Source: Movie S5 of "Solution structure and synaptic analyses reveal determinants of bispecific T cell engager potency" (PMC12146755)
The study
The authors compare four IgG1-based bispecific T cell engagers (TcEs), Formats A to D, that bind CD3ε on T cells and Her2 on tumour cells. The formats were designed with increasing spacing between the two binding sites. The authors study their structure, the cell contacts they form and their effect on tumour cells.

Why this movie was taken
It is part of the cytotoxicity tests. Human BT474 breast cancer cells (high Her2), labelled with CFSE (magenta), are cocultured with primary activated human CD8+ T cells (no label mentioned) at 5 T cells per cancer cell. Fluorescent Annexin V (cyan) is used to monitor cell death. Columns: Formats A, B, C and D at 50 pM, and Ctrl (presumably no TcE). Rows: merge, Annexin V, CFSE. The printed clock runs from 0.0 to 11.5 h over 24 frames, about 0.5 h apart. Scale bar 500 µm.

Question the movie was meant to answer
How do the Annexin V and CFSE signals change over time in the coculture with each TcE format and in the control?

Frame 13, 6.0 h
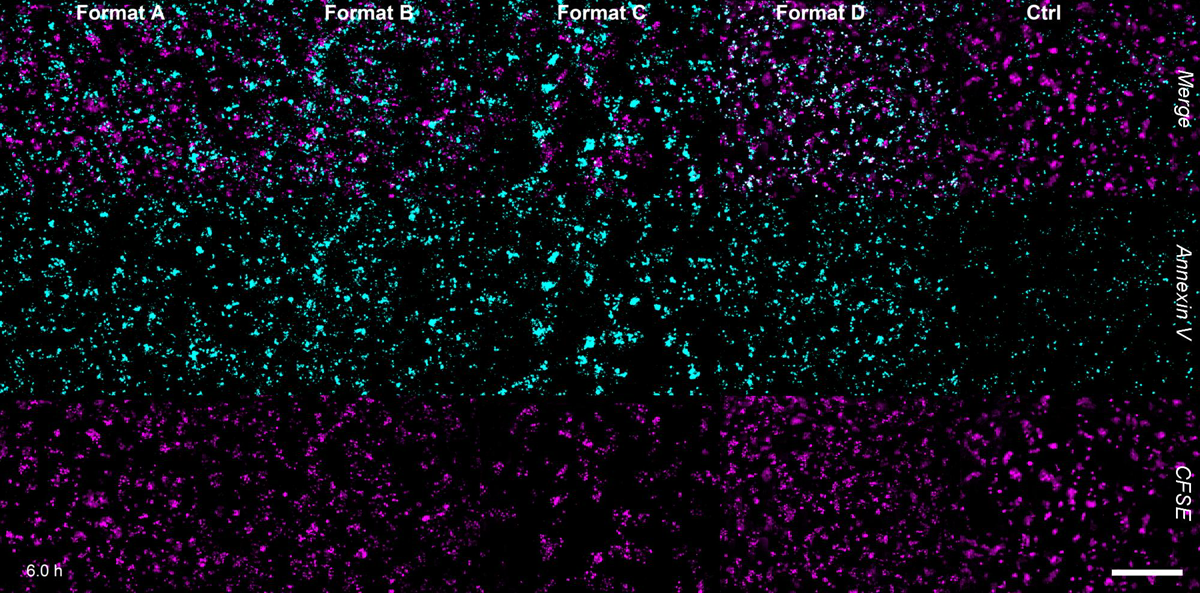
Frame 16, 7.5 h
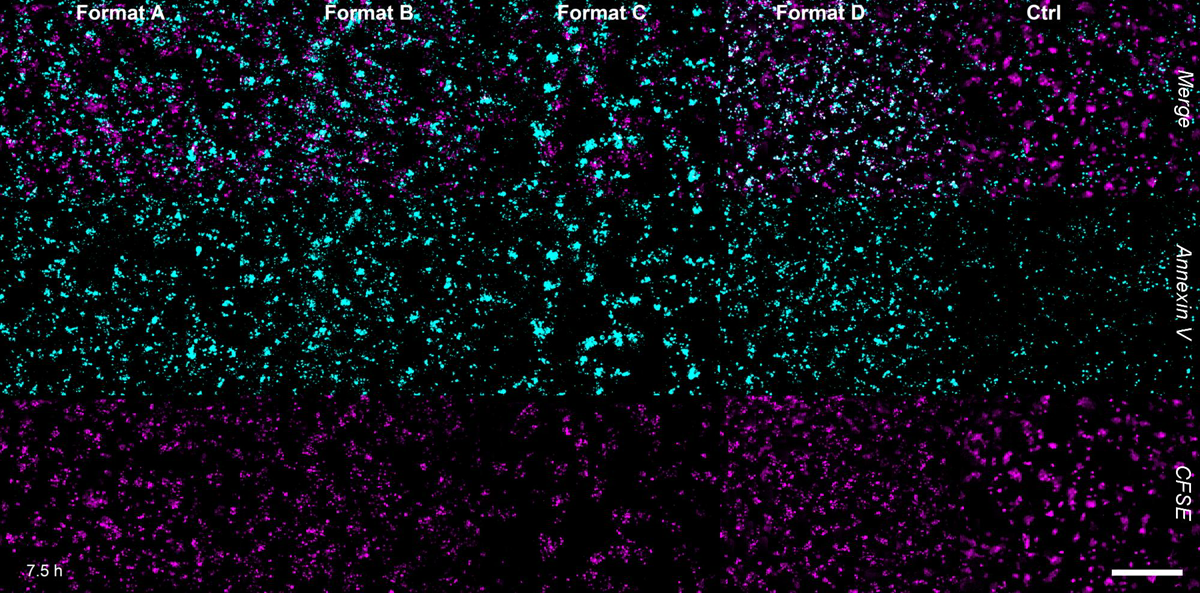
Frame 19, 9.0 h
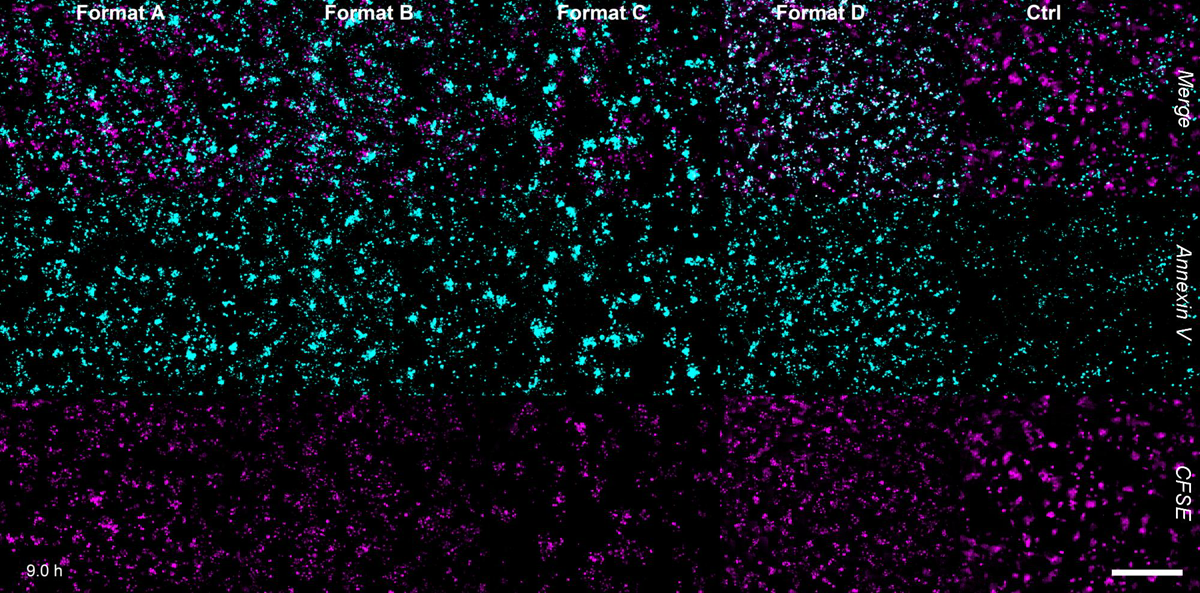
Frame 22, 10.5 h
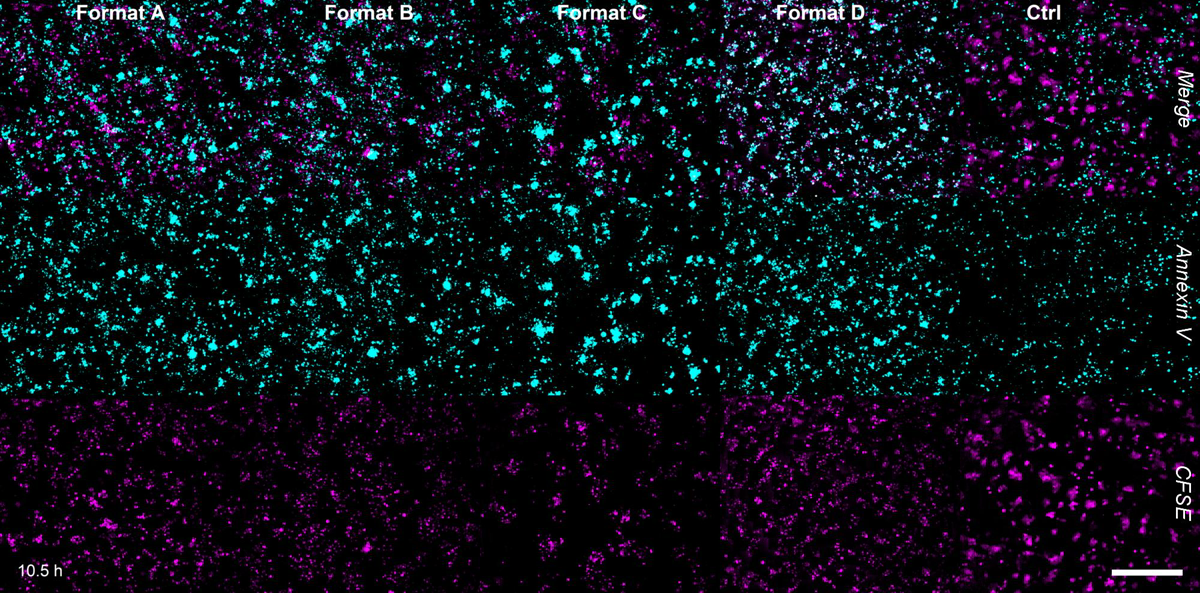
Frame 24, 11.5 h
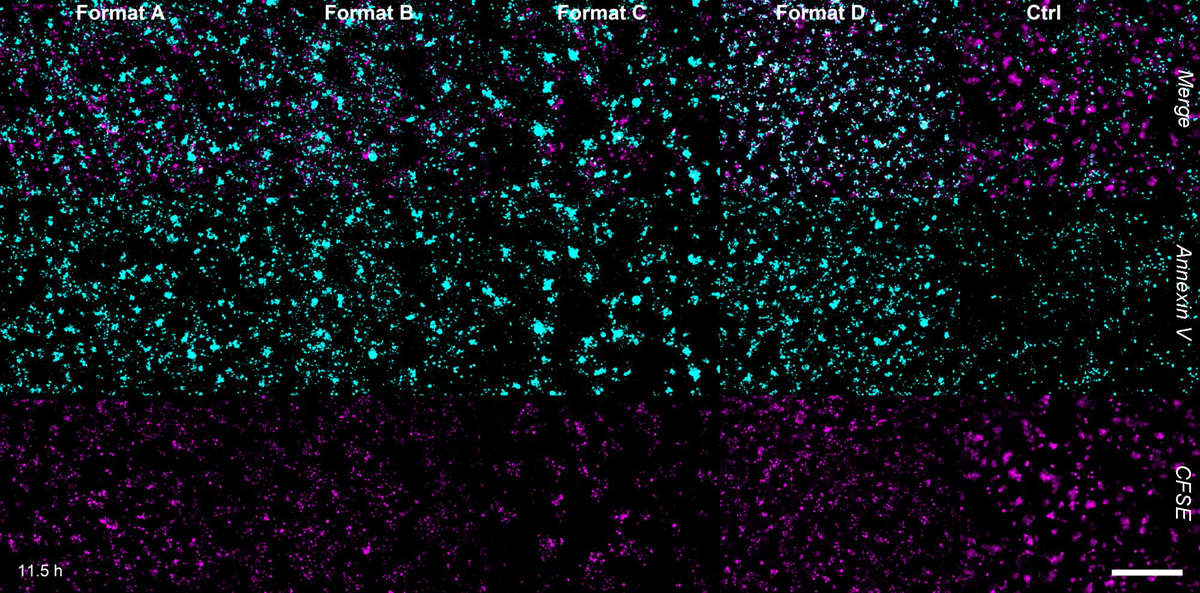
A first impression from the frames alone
A late-dying tumour group contracts as it turns Annexin V-positive and ends as a ball. Seen: a loose CFSE-positive group carries little Annexin V until about 7.5 h. Near 8.0 h it draws together and its CFSE brightens locally while CFSE across the well fades. Annexin V then covers it by 9.0 h, and both signals form one compact ball by 10.5 h. Most other groups in this well instead disperse into grains, so two opposite death morphologies coexist under the same TcE. Known: dying epithelial cells can contract by actomyosin, and activated T cells exert force through synapses and cluster with each other. Inference: either late, multi-T-cell attack gathers the group, or the cells contract while their junctions are still intact. The brightening suggests compaction before leakage.

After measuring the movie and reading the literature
One tumour clump tightens abruptly as it dies
In one well treated with a T-cell-engaging antibody, a single clump of cancer cells stayed mostly free of the death marker for about 7 hours, then within one half-hour pulled tighter as the marker spread over about half of it; no second clump did the same.

What cannot be tested comes first: T cells are unlabelled, there is no bright field, frames are 30 minutes apart and both labels clip. The cause of the change is open. What follows concerns one group of tumour cells.

The group is identifiable near the centre of the Format B well. In Movie S5 the Annexin V panel is offset from CFSE differently in each TcE column; in Format B by 6 pixels, about 43 µm. S6 is not offset, and a local search at the group gives the same shift. As displayed, the final object is a magenta lump beside a cyan one. Realigned, they overlap, with correlation 0.83 at 8.0 h.

After correction, under a tenth of the bright CFSE area is Annexin V-high up to 6.5 h and 14% at 7.5 h. At 8.0 h it is 48% and at 10.5 h 85%. Between 7.5 and 8.0 h CFSE moves inward: the central disc gains about 6,200 units and the surrounding rings lose about 5,200. Radius of gyration in a fixed window falls from about 54 to 41 µm, relaxes, then reaches about 31 µm. This supports a sudden tightening of material already there.

Several measurements weaken the story. The group was already compact at 5.5-6.5 h and loosened before re-tightening; tracked windows give a lasting contraction of only 8-16%. Bright area did not fall at the step. Thresholded CFSE rose 19%, and nearby discs fluctuate by about 20%, so arrival of other cells is disfavoured rather than excluded.

The event is unique. Of 66 islands still Annexin V-low at 6-7 h in eight TcE wells, 6 later turned positive and 1, this one, tightened in the same half-hour; S6 has none. CFSE concentration events in general show no excess of Annexin V steps: 1 of 151 against 15 of 3,179 comparison peaks. Another Format B group concentrated without Annexin V and later dispersed. Chance coincidence is therefore possible. Compaction before leakage and two opposite death modes are not shown.

I favour late death of one island with rounding and loss of anchorage, at modest confidence; pulling by T cells and incoming cells remain rivals. The paper reports only well-level Annexin V area. The nearest opened study shows T-cell clusters and BT474 killing under CD3xHER2 antibodies. The finding is a single example of a familiar kind. The more useful result is technical: overlap of Annexin V and CFSE should not be read from the displayed S5 merge for Formats A to C.

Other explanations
1. T cells gathered on the island pull it together (about 20%): for: 5:1 T cells, sideways jump, elongated strand at frame 17, Annexin V mass still growing to frame 20. Against: nothing direct; T cells are unseen. Can act together with the favoured reading.
2. Different cells drift in, or a floating dead clump lands (about 20%): for: abrupt single-frame change, displacement, sudden Annexin V, thresholded CFSE +19%; the mass test is loose (null 0.83-1.24). Against: the 6-14 px rings lose nearly what the centre gains.
3. Focus, drift or display change (about 5%): whole-well shift 0 in frames 16-18, sharpness outside the group 0.845, 0.848, 0.863; absolute focus in Methods. A local height change of this group cannot be excluded.
4. Misregistration creates the effect: the offset is real but hides the overlap.

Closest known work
Nearest: PMC11322607 (opened, passages read): CD3xHER2 bispecifics on BT474; T-cell clusters beside tumour islands and tumour killing in 2D at 48 h, tumoroid killing over days. Same cell line and drug class. Left as new: the half-hour timing of one island's tightening against Annexin V, n=1.
PMC8323222 (opened): NK cells kill epithelial cancer cells by apoptotic or necrotic modes, affected by ROCK blebs; mixed death modes, but different killer and no islands in the passages read.
PMC7669268 (opened): CTLs swarm to tumouroids; no target contraction in the passages read.
PMC8410835 (abstract; opened): delayed additive killing by several CTLs; bears on lateness, not shape.
PMC8771540, PMC5951939, PMC11967296: opened, no match in the passages searched.
That dying epithelial cells round and contract through actomyosin is general knowledge, not a result I opened.

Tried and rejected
Displayed merge at face value: rejected, column-wide offset. Concentration linked to Annexin V rise in general: not supported; steps of 2-fold or more in 1 of 151 events versus 15 of 3,179 comparison peaks; only S6 Format A had p=0.0085, uncorrected among eight wells. Concentration as TcE-specific: suggestive only; S5 control 2 of 474 peaks, S6 control 0 of 613, but Rg falls to 0.80 or less also occur in S5 control (1 of 420) and are absent in S5 D (0 of 436), S6 B (0 of 513) and S6 D (0 of 509). 'Most other groups disperse': weak; of 45 groups in B (target and its duplicate window included), 29 ended with larger Rg, 1 equal, 15 smaller; my earlier count of 31 and 14 was wrong. The island survey in a check missed the target because of an edge limit, so its zero was discarded; a check finds it. In S5 control Annexin V could not be aligned, so its island zeros (0 of 28) are weak. A check stopped on an argument error after giving the panel offsets.

